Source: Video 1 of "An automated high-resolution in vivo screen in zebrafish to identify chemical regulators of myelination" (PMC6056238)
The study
The authors couple a commercial system that delivers zebrafish larvae automatically from multi-well plates (LP Sampler and VAST BioImager) to a spinning disk confocal microscope. They use it to image myelinating oligodendrocytes in living larvae and to screen chemical compounds for effects on the number of these cells.

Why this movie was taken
It is part of the description of the equipment, not of a drug treatment. A single living larva, 4 days post fertilisation, lies in the thin-walled glass capillary of the VAST BioImager, where animals are positioned and oriented before confocal imaging. The view appears to be the BioImager's own brightfield camera: one panel, no fluorescent marker, natural colour and pigment only. The x-axis runs along the length of the capillary. Genotype and treatment are not stated for this movie. The comparable still image in the paper uses a capillary of 600 µm internal diameter; the diameter here is not stated. No scale bar, clock or frame interval is given.

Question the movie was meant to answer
How can the orientation of a larva be controlled inside the capillary, about which axis and over what range?

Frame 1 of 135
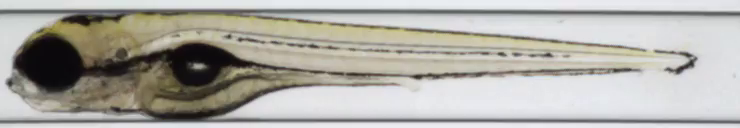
The subject is a living 4-day-old zebrafish larva, lying side-on and straight along the capillary, with its back and belly in profile. The two eyes overlap as a single dark disc, which indicates a nearly true lateral pose. The transparent body lets light pass through, so contrast comes from pigment and refraction. Melanophores, the melanin-filled pigment cells, line the back, the flank as a broken row, and the ventral trunk above the gut, while the yellow tint over the head and back probably comes from xanthophores. Behind the head, the swim bladder has inflated: its gas bends light away, leaving a dark rim around a bright centre. Beneath it lie the gut and remaining yolk, tapering toward the vent.

The spinal cord runs just dorsal to the notochord. From other work, oligodendrocytes there are wrapping axons in myelin at this age, but without a fluorescent marker they cannot be seen here. Counting them requires a repeatable view of the cord, unobstructed by pigment or the swim bladder, so the movie tests how the animal's orientation can be set, presumably by rolling it about its long axis. The larva is probably anaesthetised, though one frame cannot show that. The intact outline and inflated bladder suggest a healthy animal.

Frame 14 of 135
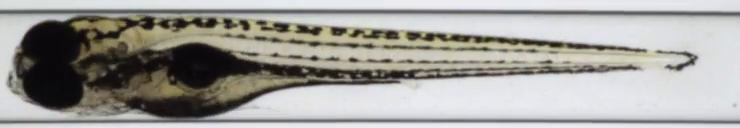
The larva is rolling about its long axis, moving from a side view to an oblique one with its back probably coming toward the camera. The turn is steady from the outset: the lateral melanophore row begins to split within the first few frames and its two parts then draw apart evenly. The single flank row noted earlier was therefore probably the left and right lateral stripes superimposed. The single dark disc resolves into two partly overlapping eyes, and the dorsal melanophore stripe broadens from an edge-on line into a field of separate cells.

Head, trunk and tail turn together without bending or sliding along the capillary, so this looks like passive rotation by the instrument rather than swimming, and it fits an anaesthetised animal. A speck near the capillary wall is carried round as well, which suggests that the capillary itself turns and the larva rides with it. The extra pigment reflects viewing angle, not melanosome dispersion. The swim bladder's bright centre disappears, probably because melanophores over its roof enter the light path, not because it deflates. A brief glint in one eye probably marks light crossing the pupil and a gap in the retinal pigment, such as the optic nerve exit.

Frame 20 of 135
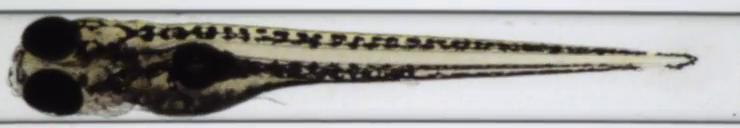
The larva keeps rolling in the same direction at a steady pace, and it is now well past side-on but still short of a dorsal view. The eyes, which overlapped before, separate completely and expose the head tissue between them. The dorsal melanophores move inward from the edge of the back, while the belly still bulges to one side.

The two lateral stripes move apart: one merges in projection with the dorsal stripe, the other with the ventral trunk pigment. That is expected of cells on opposite flanks, so it strengthens the earlier reading of superimposed left and right rows. Individual dorsal melanophores keep recognisable shapes, so the cells are not migrating or redistributing pigment.

The swim bladder draws closer to the dorsal stripe but keeps its size. Between the stripes lies a clear band of mostly muscle and notochord. The spinal cord, just under the back, probably now has pigment from the dorsal and one lateral row in its light path, making this angle poorer for counting oligodendrocytes.

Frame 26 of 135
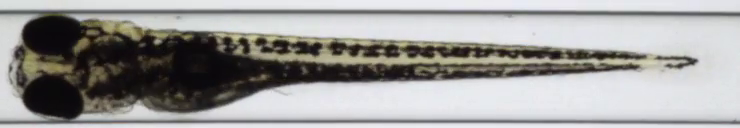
The larva keeps rolling toward a dorsal view at a steady rate, and is now roughly two-thirds to three-quarters of the way from side-on to it, with the belly still displaced to one side of the trunk. The eyes move only slightly farther apart, as expected when the line joining them is nearly square to the viewing direction. The belly bulge shrinks as the gut and yolk swing beneath the trunk.

The clear band of muscle and notochord narrows markedly, squeezed in projection between the dorsal stripe and the merging lateral and ventral pigment. The swim bladder shifts under the dorsal melanophores, and its outline is lost among overlapping pigment, so its size can no longer be judged. Dorsal melanophores keep their spacing along the body and their identities while sliding inward together, and paired cells look better separated, probably because the stripe's left and right members are now seen more from above.

More pigment therefore lies in line with the spinal cord, probably worsening the view of oligodendrocytes. Without bending or visible struggling, the motion still fits passive rotation.

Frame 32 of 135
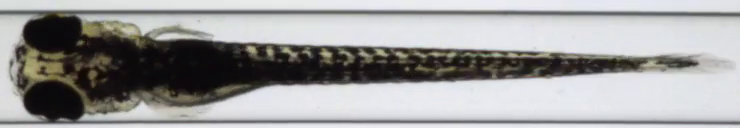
The larva has rolled almost to a dorsal view, with its back nearly over its belly. The clear window of muscle and notochord closes as the dorsal melanophores pass over the lateral and ventral pigment, leaving only irregular gaps between cells. This darkening is summed pigment, not melanosome dispersion. The swim bladder's faint centre is lost beneath it. The belly still protrudes on one side, so the turn to dorsal is not quite complete.

A pectoral fin steadily emerges from the flank behind the head without beating, which fits rotation better than a fin stroke. The tail fin, nearly invisible side-on, darkens into a fan, probably because light now crosses the thin fold almost edge-on.

The cord probably lies beneath the dorsal melanophores. However, transmitted light adds up pigment from the whole body, whereas confocal imaging of oligodendrocytes would suffer mainly from pigment between cord and objective.

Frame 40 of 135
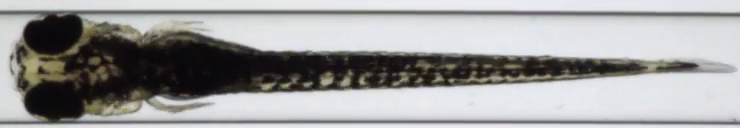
The larva rolls through a true dorsal view and out the other side, so the rotation has now passed a quarter turn from the side-on start. Around the middle of the interval, its eyes, both pectoral fins and its trunk are nearly symmetrical. The tail fin thins to a line and then widens again, which confirms that its median fold passed edge-on. The belly then reappears on the opposite side, and the other pectoral fin now stands clear of the trunk.

At the dorsal view, clear gaps open on both sides of the midline, probably muscle between the dorsal and lateral melanophore stripes, with ventral pigment hidden beneath the dorsal stripe. One side then closes as the stripes overlap again, so the closing of the clear window belongs to the oblique angles beside the dorsal view. This rapid, mirrored change again argues against melanosome movement. The spinal cord, lying in the midline, probably remained under the dorsal melanophores. The straight body and trailing fins still fit passive rotation.

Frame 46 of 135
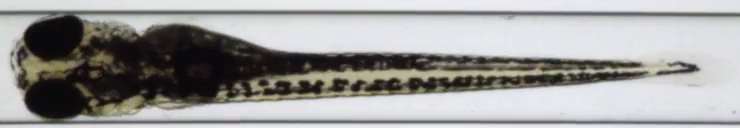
The larva keeps rolling in the same direction, away from the dorsal view and toward its other flank, reaching an oblique pose that roughly mirrors the approach. Its belly bulges farther to the new side, while both pectoral fins lose their free outlines against the trunk without beating. The thin tail fin broadens and fades as its median fold turns more face-on.

The dorsal melanophores move away from the ventral pigment, and the gaps between cells join into a continuous clear band, probably muscle and notochord. With the back toward the camera, the near-flank lateral row should project onto the ventral pigment and the far-flank row behind the dorsal stripe. Individual cells keep their shapes and spacing as the band opens, so the pigment cells are carried with the body rather than migrating. A faint pale patch reappears behind the head, probably the gas-filled swim bladder through less overlapping pigment.

The clear band does not necessarily expose the spinal cord, which probably still lies nearer the dorsal melanophores. The straight body still favours instrument-driven rotation, now showing both sides of the dorsal pose.

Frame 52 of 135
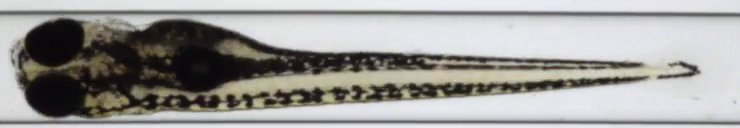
The larva keeps rolling toward its other flank and is now well past the dorsal view, though not yet side-on. Its eyes begin to close up again as one moves behind the other in projection, and the dorsal melanophores shift toward the edge of the back. Paired dorsal cells draw together while keeping recognisable shapes, as expected when left and right partners are seen increasingly edge-on.

The swim bladder separates from the dorsal stripe as a dark oval with a faint centre, supporting the earlier identification and showing that it remains inflated. A pale slit beside it steadily widens, probably gut or yolk tissue exposed between the pigment around the bladder and that of the belly.

The clear trunk band widens too. Smaller pigment marks shift relative to the dorsal cells, which is probably the far-flank lateral row moving behind the dorsal stripe. Those cells may still overlie the spinal cord in this view. The straight, steady turn still suggests passive rotation.

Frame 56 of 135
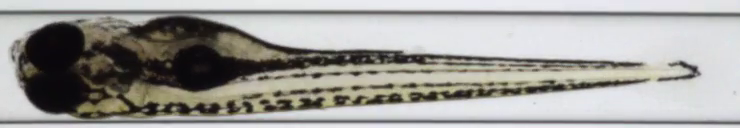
The larva keeps rolling toward its second flank, and its left and right lateral melanophore rows now come into separate view. One row slides out from the dorsal stripe toward the belly, while the other leaves the ventral pigment and moves toward the back. Such opposite motion is expected of cells on the far and near flanks of a turning body, and it supports the reading that the far row had been hidden behind the dorsal stripe. As the eyes begin to overlap again, the rows should converge if the roll continues to side-on.

Along the belly, a pigment line separates from the stripe above it and ends abruptly mid-trunk. This is probably the stripe beneath the gut and yolk extension, ending near the vent.

The swim bladder keeps its size as clear tissue widens between it and the dorsal melanophores. The spinal cord probably lies partly in the strip opening between the dorsal and far lateral rows, so the view of it may be improving.

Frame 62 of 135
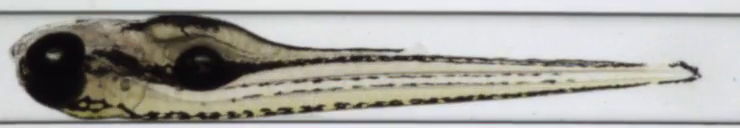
The larva has rolled almost onto its second flank, so the rotation has now covered nearly half a turn, all in one direction. The left and right lateral melanophore rows converge, closing about a third of the gap between them, as predicted for rows on opposite sides of a body nearing side-on. The eyes overlap into almost one disc, but both the remaining offset and the separate rows show that the turn is unfinished.

A glint returns in the eye near the end, close to the mirror image of the earlier pose; this fits an angle-dependent light path, though a surface reflection remains possible. Behind the eye, a rounded outline with a small dark spot clears, probably the inner ear and an otolith.

The dorsal melanophores flatten against the back as the clear strip between them and the lateral rows widens. That strip probably contains much of the spinal cord, so this pose should suit oligodendrocyte counting better than the oblique ones. The body stays straight, still favouring passive rotation.

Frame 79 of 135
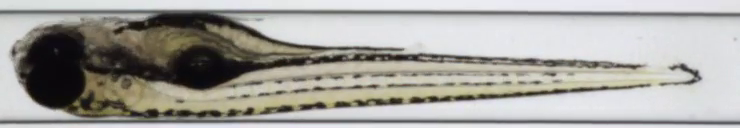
The larva rolls through its second true side-on pose, now half a turn from the start, and then on past it without an evident pause. The eyes merge into one disc and the left and right lateral melanophore rows converge into a single broken line, as predicted. The eyes and rows then separate again. The head melanophores now show a different pattern from the pose before side-on, so the animal probably keeps turning, belly toward the camera, rather than reversing.

At side-on, the swim bladder regains its bright centre and then dims at an unchanged size, supporting changing light paths over deflation. The folded gut stands out beside it.

The dorsal melanophores also line up edge-on, thinning their stripe. Faint lines along the trunk, probably the notochord's borders, clear below them. The spinal cord should lie between these landmarks with little pigment across it, making this pose the best so far for oligodendrocyte counting. As the roll continues, the dorsal and ventral stripes broaden again.

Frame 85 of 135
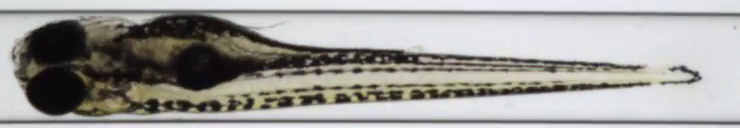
The larva keeps rolling past its second side-on pose, with the belly still probably coming toward the camera. Its eyes separate until they barely touch. The eye on the dorsal side keeps a complete, crisp outline, which fits the nearer eye and supports the reading that the animal did not reverse.

The left and right lateral melanophore rows part steadily, one closing on the dorsal stripe and the other on the ventral stripe. Cells in both rows keep their spacing. The dorsal stripe opens into paired cells with yellow gaps, probably xanthophores, and the pigment over the belly spreads into a speckled field. This is again a change of viewing angle. A thin edge extends past the belly without beating, probably a pectoral fin.

The swim bladder loses its last bright slit at unchanged size. The clear band between the lateral rows widens, but the strip next to the dorsal stripe narrows. The spinal cord probably lies near that strip, so its view is likely worsening again.

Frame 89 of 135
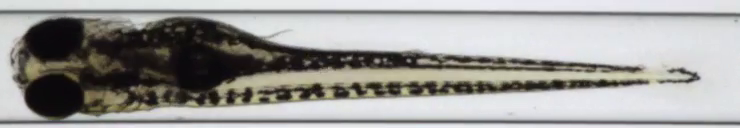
The larva keeps rolling in the same direction toward a belly-first view, now clearly oblique. Its eyes, which barely touched, separate to expose a strip of head tissue; fine pale lines there may be jaw cartilage, though this view cannot resolve them.

The two lateral melanophore rows complete their divergence, one merging with the dorsal stripe and the other with the ventral pigment. If the belly is turning toward the camera, the row reaching the dorsal stripe belongs to the near flank. The clear trunk band changes little in width, while the narrow strips outside the lateral rows close. The dorsal melanophores move inward from the back's edge and almost meet the swim bladder, whose dark outline keeps its size.

Near-flank pigment therefore probably now crosses the light path to the spinal cord, bearing out the expected worsening view for oligodendrocyte counting. The straight body and the thin edge beside the belly, still not beating, continue to fit passive rotation.

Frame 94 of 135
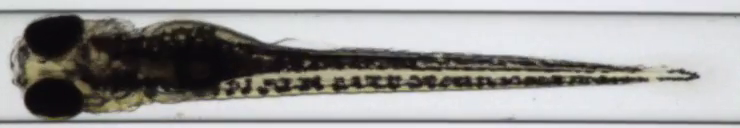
The larva keeps rolling steadily toward a belly-first view, and the clear band of trunk muscle and notochord narrows to about half its width. The dorsal melanophores slide inward from one side while the ventral pigment hardly changes. Along the back, a thin pigment streak overlapping the dorsal cells opens into two staggered tiers. This is probably the near-flank lateral row crossing the dorsal row in projection, which supports the earlier assignment. The eyes draw only slightly farther apart, as the line between them nears square to the view.

The swim bladder now overlaps the foremost dorsal melanophores, and the pale gap beside it, probably gut or yolk tissue, almost closes. A fine translucent edge appears along the belly side of the trunk, probably the ventral fin fold turning toward edge-on, as the tail fin did near the dorsal view.

The spinal cord is probably swinging behind the notochord and gut from this camera's side, a still poorer view for counting oligodendrocytes. The straight body still favours passive rotation.

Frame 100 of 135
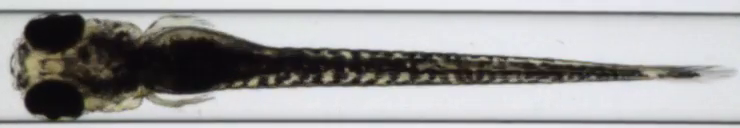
The larva has rolled almost to a belly-first view, so the one-way rotation is nearing three-quarters of a turn. The clear band of muscle and notochord closes steadily as dorsal, lateral and ventral melanophores overlap in projection. The dark midline is now flanked by a row of pale gaps on each side, much as at the dorsal view. The belly still bulges farther to one side, so the turn is not quite complete.

Both pectoral fins now emerge from the flanks, trailing without beating. The tail fin darkens at the tip as its median fold nears edge-on, and the fine edge behind the belly retreats into the trunk outline, supporting its reading as ventral fin fold. Each eye shows a small notch or bump on its outer margin, probably the lens in profile.

Merged pigment hides the swim bladder, so its size cannot be judged. The spinal cord probably lies on the far side of the gut and notochord, a poor pose for viewing oligodendrocytes from this side.

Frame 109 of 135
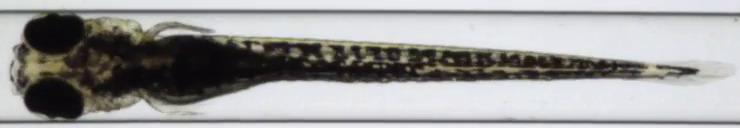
The larva rolls through a true belly-first view and out the other side, so the one-way rotation has now passed three-quarters of a turn. Midway, the trunk and both pectoral fins become nearly symmetrical and the tail fin thins to a line, as its median fold passes edge-on. The belly then bulges toward the opposite side and the tail fin broadens again.

At the symmetrical pose, pale gaps flank the dark midline evenly, probably muscle between the midline and lateral melanophore rows. Afterward the gaps on the belly's new side close. Those on the other side shift inward, and a thin yellow edge opens outside them, probably xanthophores along the back coming into profile. This closely repeats the dorsal passage because transmitted light sums pigment from both surfaces, so direction of turn identifies belly-first better than trunk pattern does.

One pectoral fin now stands clear while the other lies closer to the trunk, neither beating, which still fits passive rotation. The spinal cord is probably swinging out from behind the gut and notochord, but overlapping pigment still crosses it.

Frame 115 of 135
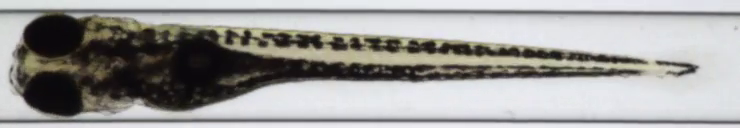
The larva keeps rolling in the same direction, out of the belly-first view and toward its starting flank, with the belly now back on the side it occupied before the dorsal passage. The clear band of muscle and notochord reopens: isolated gaps between melanophores first join into a continuous strip, which then widens as the dorsal pigment moves toward the back's edge and away from the ventral pigment. The dorsal blocks flatten and their upper and lower parts shift slightly relative to each other, probably the near-flank row crossing the dorsal row in projection.

The swim bladder regains a dark rounded outline with a faint centre, so it remains inflated. The eyes draw slightly closer, the pectoral fins lose their free outlines without beating, and the tail fin fades as its fold turns face-on.

The spinal cord probably still has dorsal and near-flank pigment in its light path. If the roll continues, the lateral rows should separate and converge again.

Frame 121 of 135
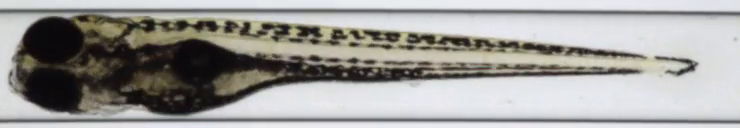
The larva keeps rolling toward its starting flank, and its two lateral melanophore rows now separate from the stripes that hid them, as predicted. One row leaves the dorsal stripe toward the belly, while the other emerges from the ventral pigment toward the back. Since the belly faces the camera, the first should belong to the near flank and the second to the far flank, the reverse of the dorsal-side passage. One eye increasingly covers the other with its complete outline, which fits the nearer eye on the dorsal side. The rows have still to converge.

Paired dorsal melanophores draw together as their stripe turns toward edge-on. The swim bladder pulls clear of them at unchanged size, and the pale wedge beside it, probably gut or yolk, widens steadily.

A fine line sharpens below the front dorsal melanophores, possibly the boundary between spinal cord and notochord. The cord's view is probably improving as near-flank pigment moves off it. The straight body still fits passive rotation.

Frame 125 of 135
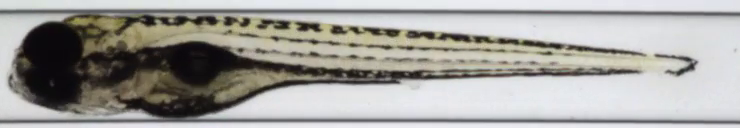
The larva keeps rolling toward its starting flank, and its two lateral melanophore rows now converge, as predicted. The gap between them shrinks by about a quarter, while clear strips widen between the upper row and the dorsal stripe, and between the lower row and the ventral pigment. The upper row stays crisp while the lower one looks paler and softer, as expected if it lies on the far flank behind more scattering tissue; this supports the earlier assignment. The nearer eye covers more of the other, but the offset shows the turn is not yet side-on.

A small glint appears in the far eye, again probably an angle-dependent light path. Along the belly, the pigment line ending abruptly mid-trunk, probably near the vent, stands free again. The swim bladder keeps its size.

Most near-flank pigment has probably moved below the spinal cord, leaving a clearer path for viewing oligodendrocytes. The straight body and recognisable melanophores still fit passive rotation.

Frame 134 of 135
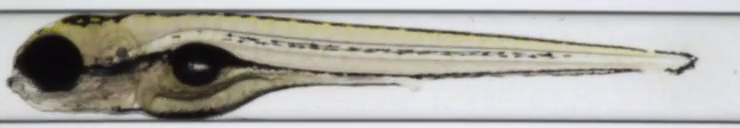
The larva has rolled back to almost its starting side-on pose, completing very nearly a full turn about its long axis in one direction. Its two eyes merge into one dark disc, and the lateral melanophore rows close to a single, slightly staggered band. This remaining stagger suggests a pose a few degrees short of true lateral. The dorsal stripe steadily thins to an edge-on line.

The swim bladder regains its bright centre at unchanged size, so its repeated dimming came from viewing angle, not gas loss. Gut folds and the inner ear, with a probable otolith, also clear. The recovery of the opening pigment pattern and straight posture strongly favours passive rotation over melanosome movement or swimming.

A fine line along the trunk, probably the notochord's dorsal border, now runs above the lateral rows. The spinal cord should lie between it and the dorsal stripe, largely free of pigment. Full-circle control therefore lets either flank be presented for counting oligodendrocytes, though the cells themselves remain unseen here.

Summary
A living 4-day-old zebrafish larva is rolled about its long axis as an almost rigid body, at a constant step and in one direction. It starts side-on (frame 1), passes a dorsal view at about frame 35, is side-on again on its opposite flank at about frame 70, passes a belly-first view at about frame 103, and is about 4° short of its starting pose by frame 134. The movie holds 90 distinct views, about 4° apart (about every third frame repeats its neighbour). Real time is unknown because no frame interval is given.

The larva neither bends nor visibly beats its fins. A speck near the capillary wall circles at the same 4° per view, so the capillary and its contents turn together and the larva, likely anaesthetised, rides passively. Melanophores are carried with the body: left and right lateral rows cross, hide and realign, and the opening pattern returns, so darkening comes from summed pigment rather than melanosome movement. The gas-filled swim bladder dims and brightens with angle but shows no obvious size change whenever its outline is visible. Lateral poses leave the probable spinal cord region clearest of pigment. Oligodendrocytes and myelin cannot be seen.

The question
The larva can be turned about its head-to-tail axis through a full circle: the views span about 356°, and one more 4° step would close it. This agrees with the 360° rotation described for this instrument in other work [PMC7719691]. Frames 1, 35, 70, 103 and 134 mark the side, dorsal, opposite side, belly-first and near-closing poses. The turn does not reverse at the second flank: the trunk afterward matches the mirrored view of half a turn earlier better than the views it has just passed through. Dorsal probably comes first, because the belly-side eye is the crisper, nearer one before frame 70, whereas the dorsal-side eye is the crisper one afterward.

Control appears to work by turning the capillary, although the motor is outside the view. The movie does not test stopping at a chosen angle or repeatability over several turns. Nor does it show that orientation improves oligodendrocyte counts.

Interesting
1. The lateral melanophores are evenly spaced along each flank, and the left and right rows are partly in register (frames 14, 62, 82 and 125 show the same alignment). A shared segmental cue, such as the repeating muscle blocks, could set the spacing on both sides; chance alignment of two regular rows in one animal is the alternative. Confidence is moderate in the register, low in the cause. Mapping these cells against muscle-block boundaries in many siblings would test it.

2. Melanophores look alike in the opening and closing views, so no obvious melanosome movement occurred under the illumination. In other work, white light makes dark-adapted larvae of this age disperse melanosomes quickly and then aggregate them more slowly [PMC3906139]; anaesthetic, prior light adaptation or a short recording could each explain the lack of change. I am fairly sure pigment did not change visibly, but unsure why. Timed imaging at one fixed angle, with and without anaesthetic and after light or dark adaptation, would separate these.

3. A dark branched mark, probably one melanophore, stands out between gut and swim bladder on the second flank (frames 62 to 76) but not in the opening or closing views. Transmitted light should reveal an opaque cell from either side, so it probably lies near the second flank and is blurred through tissue from the first. Gut folds may also differ between the two flanks (frames 1 and 70), which could reflect normal left-right asymmetry of the viscera, depth-dependent blur or gut movement. Confidence is low to moderate. Comparing exact side views across siblings, with a gut or liver reporter, would test it.

